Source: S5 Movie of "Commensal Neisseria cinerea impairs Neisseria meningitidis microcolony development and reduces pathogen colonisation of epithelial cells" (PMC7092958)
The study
The authors infect layers of human A549 airway epithelial cells with the pathogen Neisseria meningitidis, the related commensal Neisseria cinerea, or both, and study how each bacterium behaves on the cell surface and whether one affects the other.

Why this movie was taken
It is the co-infection condition of a live-imaging set; companion movies show N. meningitidis alone and N. meningitidis with an N. cinerea mutant lacking type IV pili. Here both species are wild-type and were added together, each at 50 bacteria per cell, without washing before imaging. Red is N. meningitidis strain 8013 expressing sfCherry; green is N. cinerea strain 346T expressing GFP. The A549 cells carry no fluorescent label. Single panel, widefield fluorescence, both channels merged. One frame every 10 min, 28 frames, starting 1.5 h after infection and running to about 6 h (the caption says a 6 h period, but the methods and frame count fit 4.5 h). No clock or scale bar in the frames.

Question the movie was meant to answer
When both species are on the same epithelial cell layer, how are the red and green bacteria arranged relative to each other, and how do their size, shape and position change over time?

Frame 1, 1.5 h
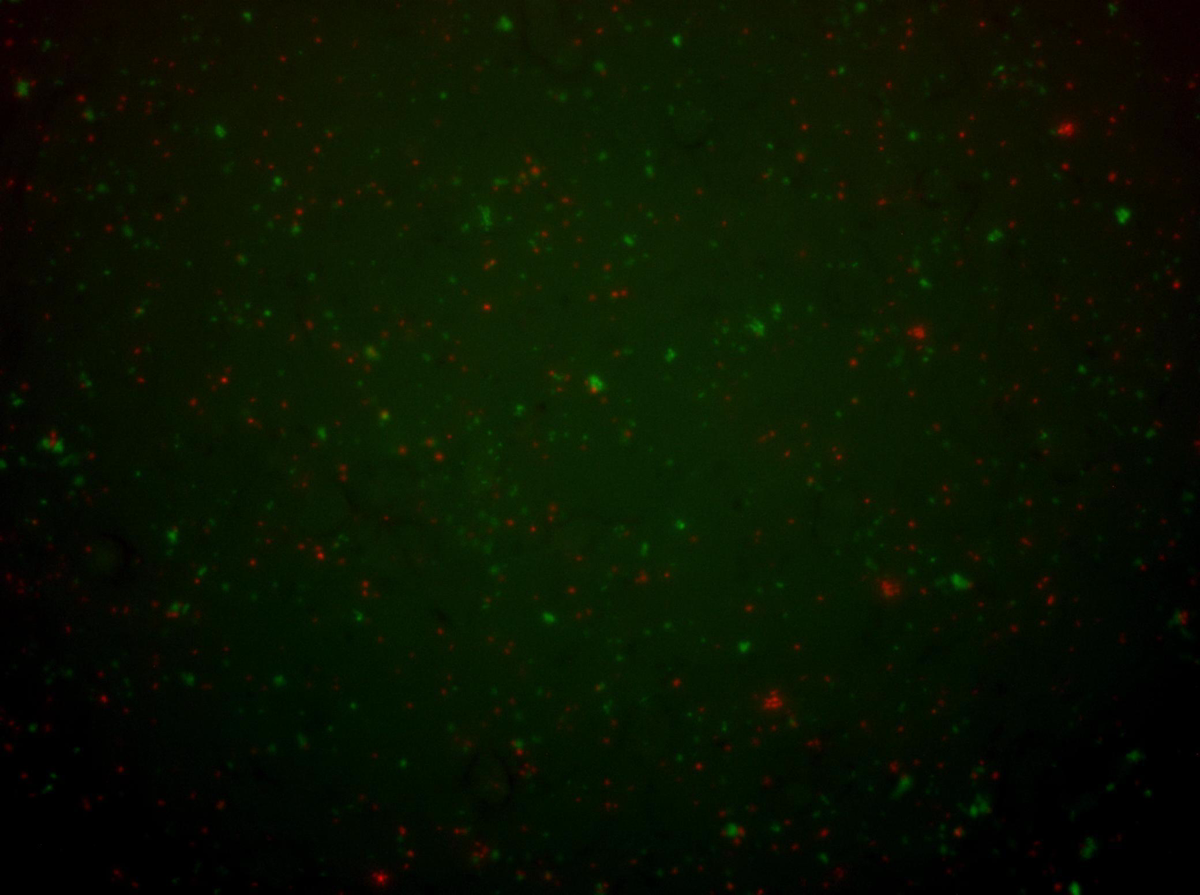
Two related Neisseria species are at an early stage of colonising the same airway epithelium, mostly as single cells, pairs and small clumps that have not yet merged into large communities. The unlabelled A549 cells provide the surface. N. meningitidis reports its position through sfCherry and N. cinerea through GFP. In both species, type IV pili are known to promote bacterium-to-bacterium contact and microcolony formation (PMC8263058); in meningococci they also mediate attachment to host cells. Cycles of pilus extension and retraction drive meningococcal twitching motility (PMC4449605) and can pull cells into microcolonies, which then grow by division and fusion. Placing both species together tests whether they build separate microcolonies, mix, or alter each other's aggregation and spread.

At 1.5 h, most meningococci are scattered points, probably individual diplococci, with only a few compact clusters. N. cinerea also includes many faint small points, but more of it already sits in small, irregular clumps, suggesting that it aggregates earlier or arrived partly aggregated. The species are interspersed across the layer yet largely separate. A few clumps contain both signals, which could be true contact or chance overlap in widefield depth. Because the layer was not washed, some bacteria may still be settling or floating, so one frame cannot show which are attached.

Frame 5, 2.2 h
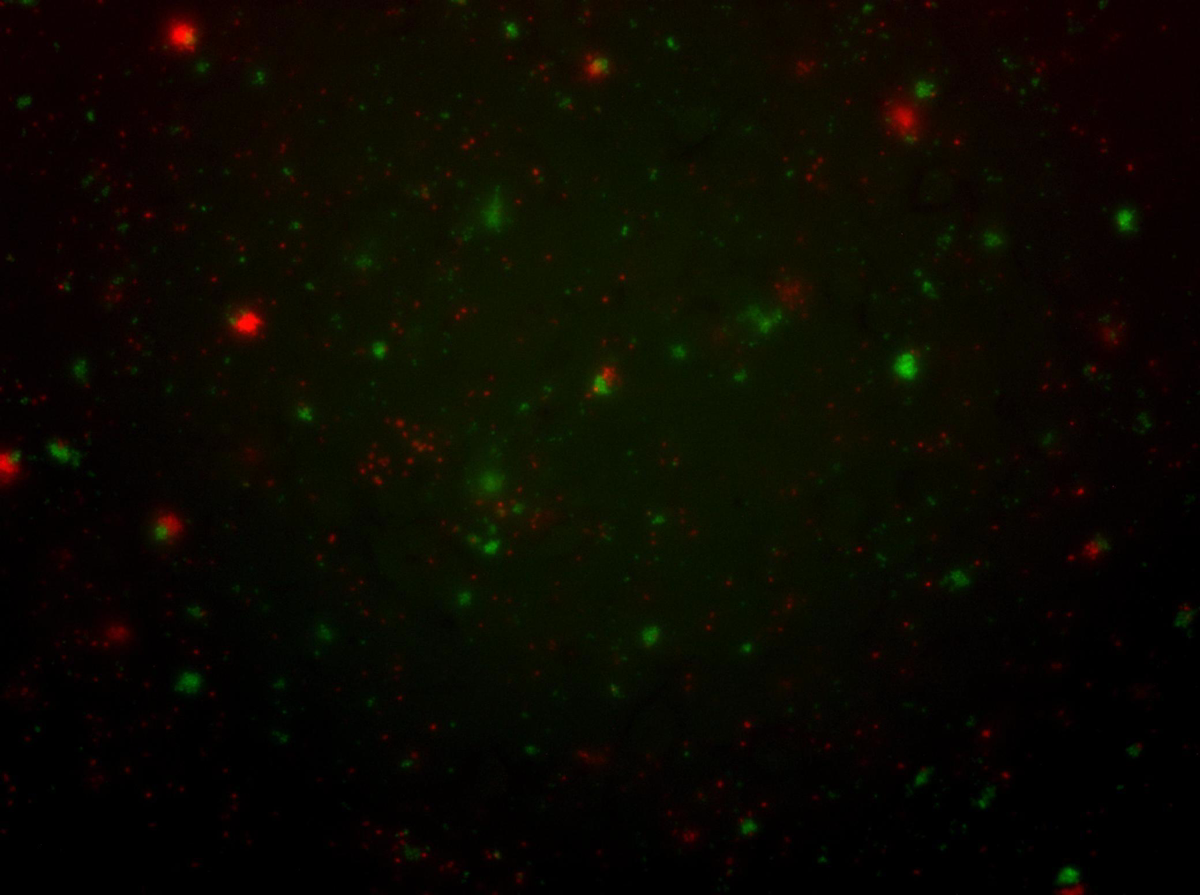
The meningococci are moving from scattered diplococci to microcolonies, by gathering existing cells and by the arrival of ready-made clusters. By 2.2 h several dense, rounded sfCherry clusters stand where there were only scattered cells. Division could roughly double the population at most in 40 minutes, so recruitment, probably through type IV pilus retraction and cluster fusion, must do much of the work. One cluster near the upper left appears dense within a single ten-minute step, among only scattered cells, so it probably rolled in or settled already formed. Isolated meningococci are not used up: about 500 remain in view, as many as at the start, so division or settling replaces those recruited. The few loose clusters present at 1.5 h are gone by 1.7 h, so meningococcal aggregates are still mobile or weakly attached.

Many N. cinerea clumps hold position and become somewhat more compact, suggesting firmer anchorage. The largest, right of centre, arrives already clumped by 1.7 h, shifts once by 1.8 h, then stays put. One toward the left gains a loose group of meningococci on its flank by 1.7 h, which then tightens against it; a central clump acquires a similar neighbour. About half of the large meningococcal clusters already touch N. cinerea, several times more than chance placement would give, which favours real contact. The species remain side by side rather than intermixed.

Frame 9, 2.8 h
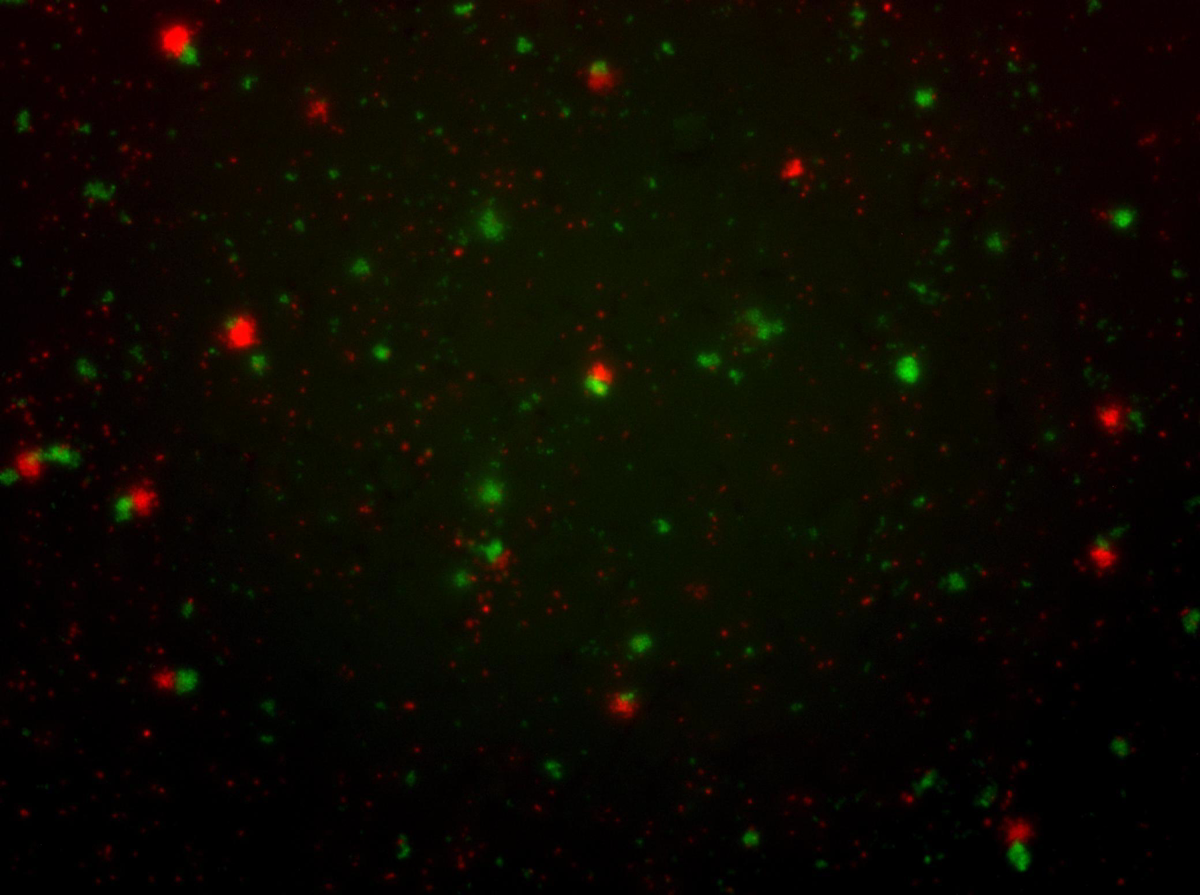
The two species are now joining into paired microcolonies: 12 of the 14 large meningococcal clusters touch an *N. cinerea* clump, against about two expected by chance, and most pairs keep a clear internal boundary. Motion, more than growth, builds these contacts. An *N. cinerea* clump near the large left meningococcal cluster stays put until 2.7 h, then is gone by 2.8 h as a similar one appears beside that cluster, probably the same clump pulled in. At the left edge, a meningococcal cluster instead closes on a stationary *N. cinerea* clump.

Two pairs travel and reorient as units, so the species are physically coupled, and *N. cinerea* anchorage is not absolute. Pilus retraction could supply the pull; stronger within-species than cross-species adhesion could keep the halves unmixed, though neither is tested here.

Not every encounter leads to pairing: the blurred meningococcal cluster beside an *N. cinerea* clump at the upper right at 2.2 h is gone by 2.3 h, while the clump stays. It was there in that one frame only, so it was probably drifting past and may never have attached. The loose meningococcal group also dispersed rather than compacting in place.

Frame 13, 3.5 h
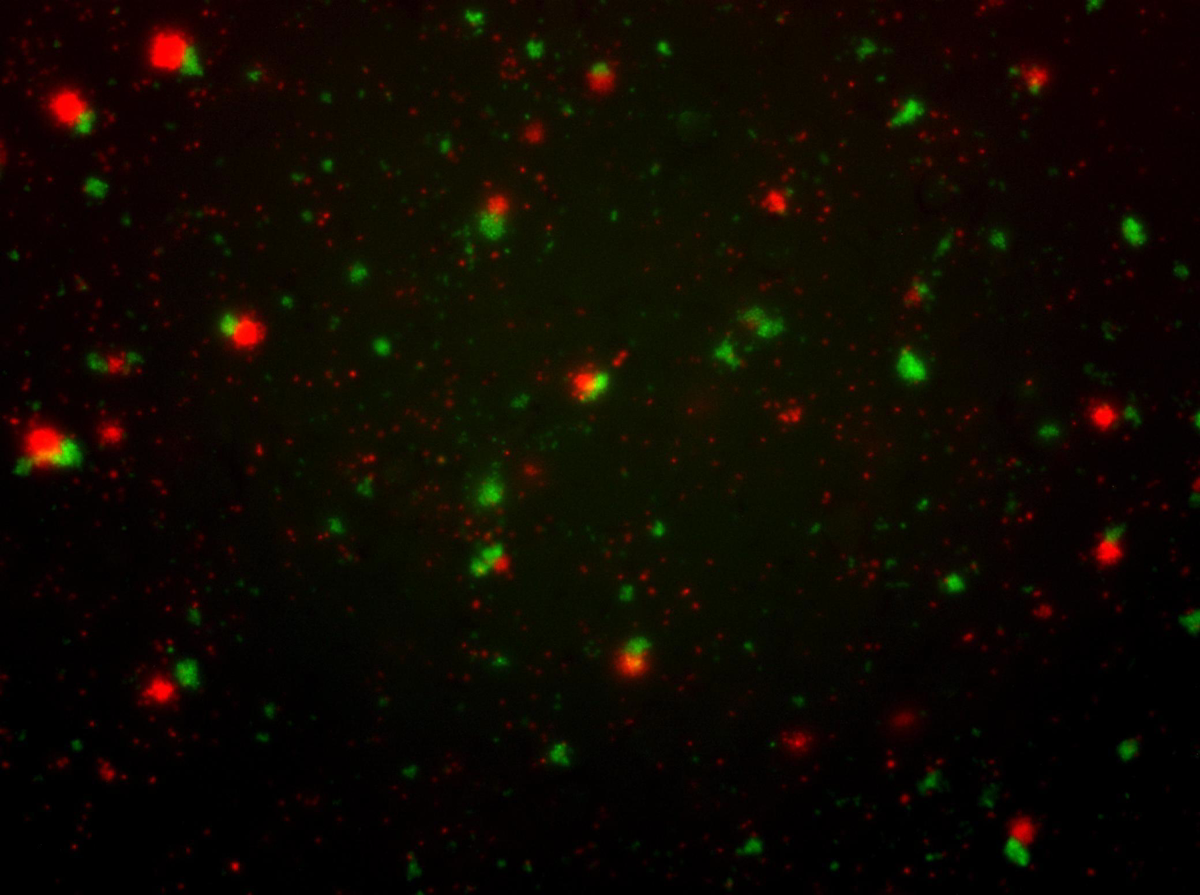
Mixed microcolonies are now fusing with one another, and each species stays with its own kind. At the left edge, two neighbouring pairs become one larger pair by 3.0 h. Its meningococci form one mass, with *N. cinerea* as a large lobe on one side and a small one on the other. A ten-minute step is too fast for growth, so this is probably pilus-driven coalescence, with stronger within-species adhesion keeping the halves apart.

Meningococcal clusters usually do the travelling. One below centre closes steadily on a nearly stationary *N. cinerea* clump, and another lodges between two stationary clumps by 3.5 h. A large cluster enters at the upper left already formed, then has *N. cinerea* on its flank. The upper-central *N. cinerea* clump gains a small meningococcal cap by 3.0 h, which then becomes denser.

Pairing is common but not universal: a large *N. cinerea* clump right of centre still has no meningococcal cluster attached, and the lower-left pair separates by 3.0 h before its members draw close again.

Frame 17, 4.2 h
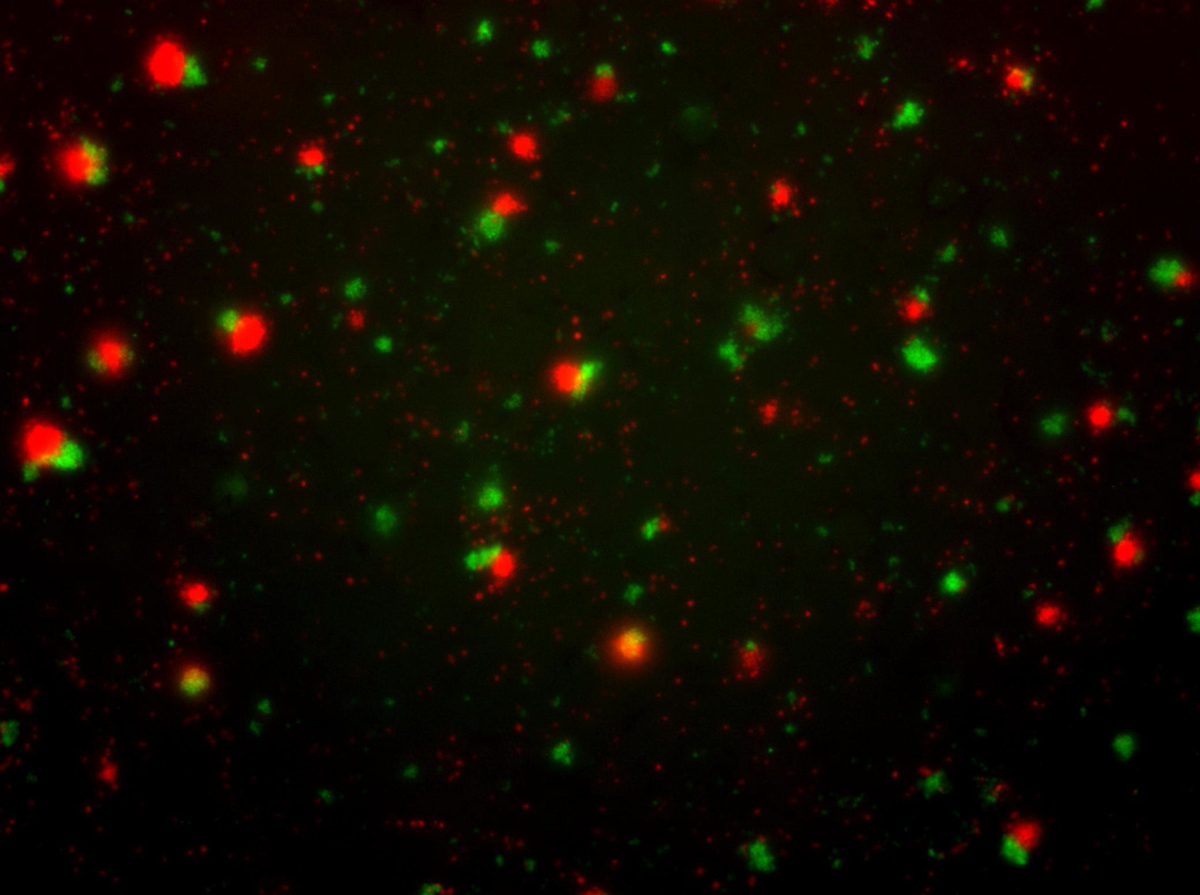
Mixed microcolonies are enlarging by capturing more clusters, then rounding up. Near the upper left, a meningococcal cluster carrying *N. cinerea* travels to a nearly stationary *N. cinerea* clump; by 3.8 h the free clump is gone and the pair's *N. cinerea* flank is larger, so it was probably absorbed there. At left, meningococci between two *N. cinerea* clumps condense after 3.8 h into a dense core with *N. cinerea* still at its sides. Smaller pairs also assemble from loose cells, probably through pilus retraction, with division adding mass.

Separation is less clear-cut than before. The lower-left pair closes by 3.8 h, and its signals now overlap, as do those of the pair below centre. One species may lie over the other or the two may be mixing; widefield depth cannot distinguish these.

*N. cinerea* also moves: a clump near the right edge shifts by 3.7 h, then has meningococci on its flank. The large clump right of centre still has none attached.

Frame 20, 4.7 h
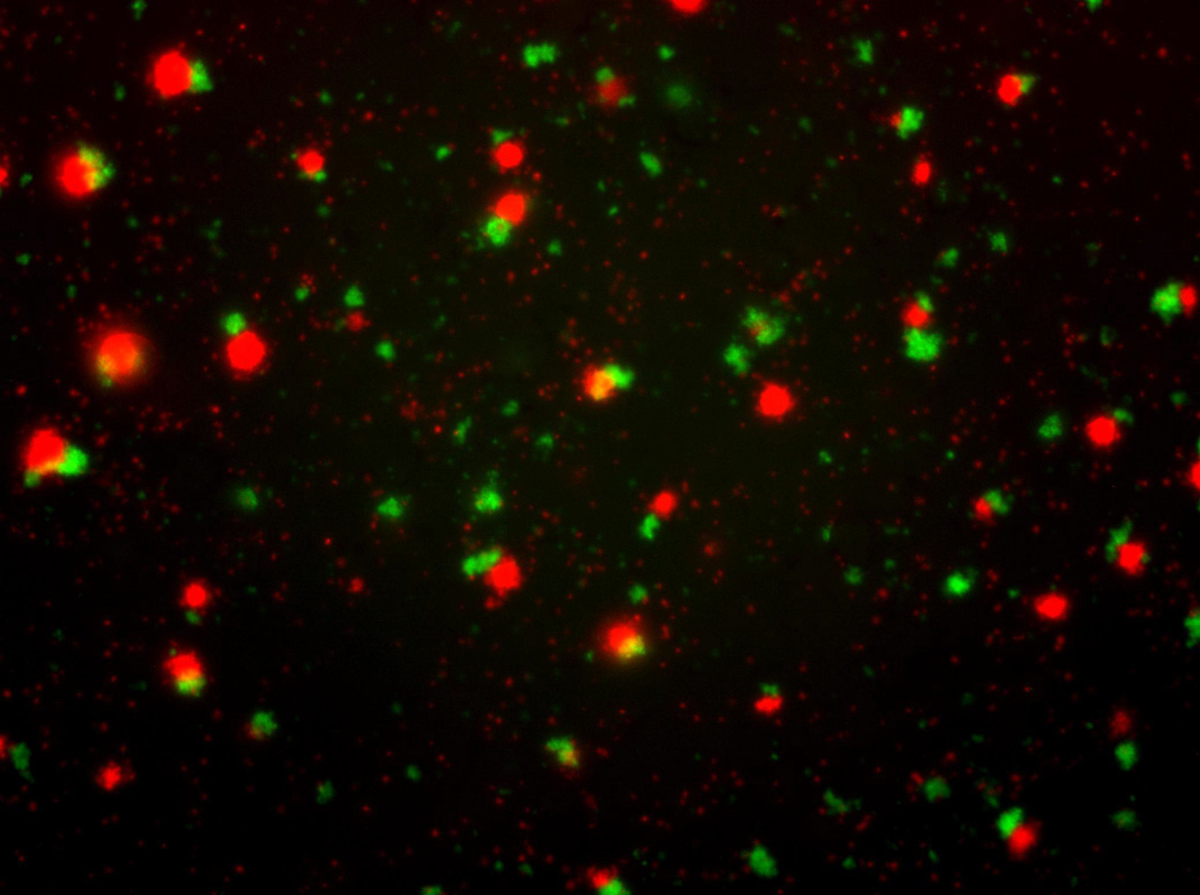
Most paired microcolonies stay segregated as they turn, which weakens my suggestion that the species might be mixing. The overlapping lower-left pair resolves by 4.3 h into meningococci with *N. cinerea* on one side, and the pair below centre separates similarly by 4.7 h. The central pair does the reverse: its halves swing apart by 4.5 h, then overlap again. Overlap this reversible suggests one species lying over the other, perhaps as uneven pilus pulling rotates the pair. The large left cluster is an exception: from 4.3 h *N. cinerea* signal overlaps its meningococcal core and persists, and there stacking and mixing cannot be told apart.

Recruitment continues. The large *N. cinerea* clump right of centre, unattached until now, touches a meningococcal cluster by 4.5 h, which ends up between it and a smaller *N. cinerea* clump. Several other clumps acquire small meningococcal clusters, including one near the upper right and two in the lower half.

Pairing is not required for meningococcal aggregation, however. Just right of centre, a small loose group becomes a dense cluster by 4.3 h without visible *N. cinerea* attached. Its sfCherry rises about fourfold in ten minutes, too much for division or for the few cells around it, so a ready-made cluster probably joined from above or nearby. Single meningococci between microcolonies are more numerous than at the start.

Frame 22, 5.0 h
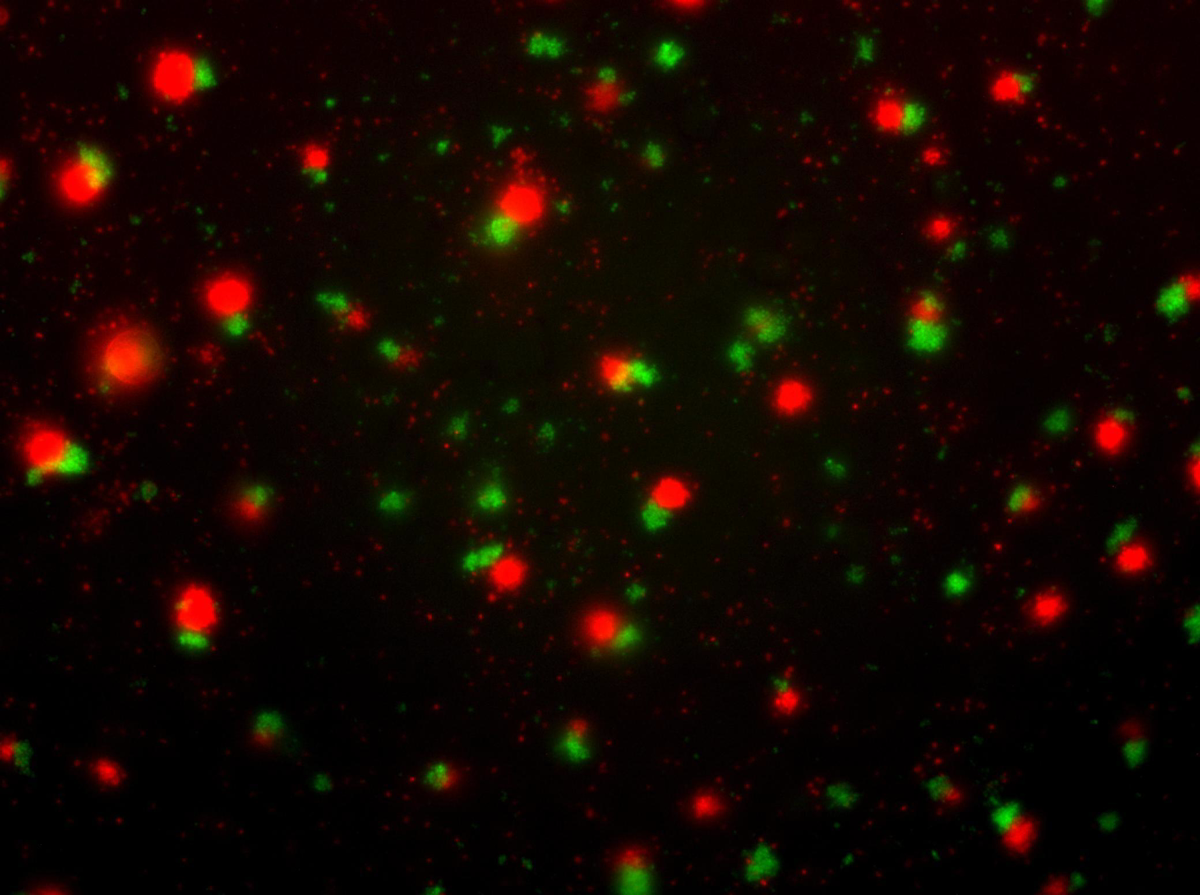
Meningococcal clusters are now merging with each other even where this means leaving an *N. cinerea* partner. In the upper centre, two neighbouring mixed microcolonies become one meningococcal mass by 4.8 h; the lower *N. cinerea* flank comes along, while the upper clump stays behind as a small remnant. At lower left, two pairs likewise fuse by 5.0 h into one dense cluster with *N. cinerea* at its base. In both cases the merged mass holds about as much sfCherry as the two clusters did, as fusion predicts. This fits stronger within-species than cross-species adhesion, probably with pilus retraction supplying the pull.

*N. cinerea* can still act as an anchor: at left, a meningococcal cluster swings to the opposite side of a nearly stationary *N. cinerea* clump by 4.8 h, still in contact in both frames.

Recruitment also reaches previously unpaired *N. cinerea*. Clumps in the left half gain meningococcal caps by 4.8 and 5.0 h. A large cluster abuts the upper-right clump by 4.8 h, carrying more sfCherry than the visible small clusters nearby could supply, so at least part of it probably rolled in or settled already formed. The dense meningococcal cluster right of centre remains unpaired.

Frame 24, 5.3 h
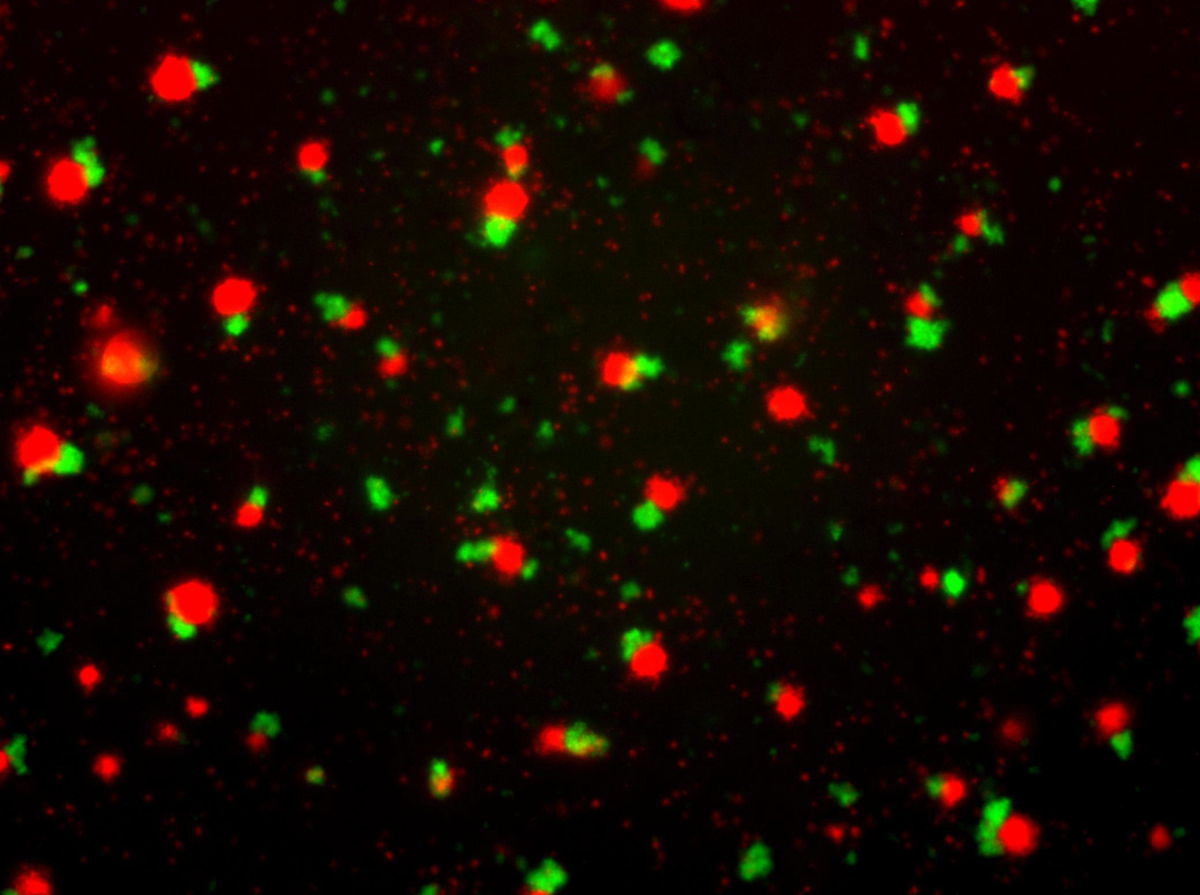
The communities keep rearranging through recruitment, and *N. cinerea* clumps now lie on more than one side of several meningococcal clusters. In the upper centre, loose meningococci trailing from the fused mass condense by 5.2 h into a small dense cluster, which by 5.3 h sits between that mass and the *N. cinerea* clump left behind. That separation was therefore not final. At upper right, a meningococcal cluster ends up between two *N. cinerea* clumps, and farther right a clump still free at 5.2 h is against a cluster's flank at 5.3 h.

The pair below centre reverses its orientation by 5.2 h, then holds it, probably by pivoting under unequal pilus pull, although partner exchange is possible. Just right of centre, an *N. cinerea* clump gains an overlapping meningococcal signal; widefield depth cannot show whether they mix.

Small dense meningococcal clusters also appear at lower left and beside a compact *N. cinerea* clump at right by 5.3 h, too quickly for growth, so they assembled or arrived. The large cluster right of centre remains unpaired.

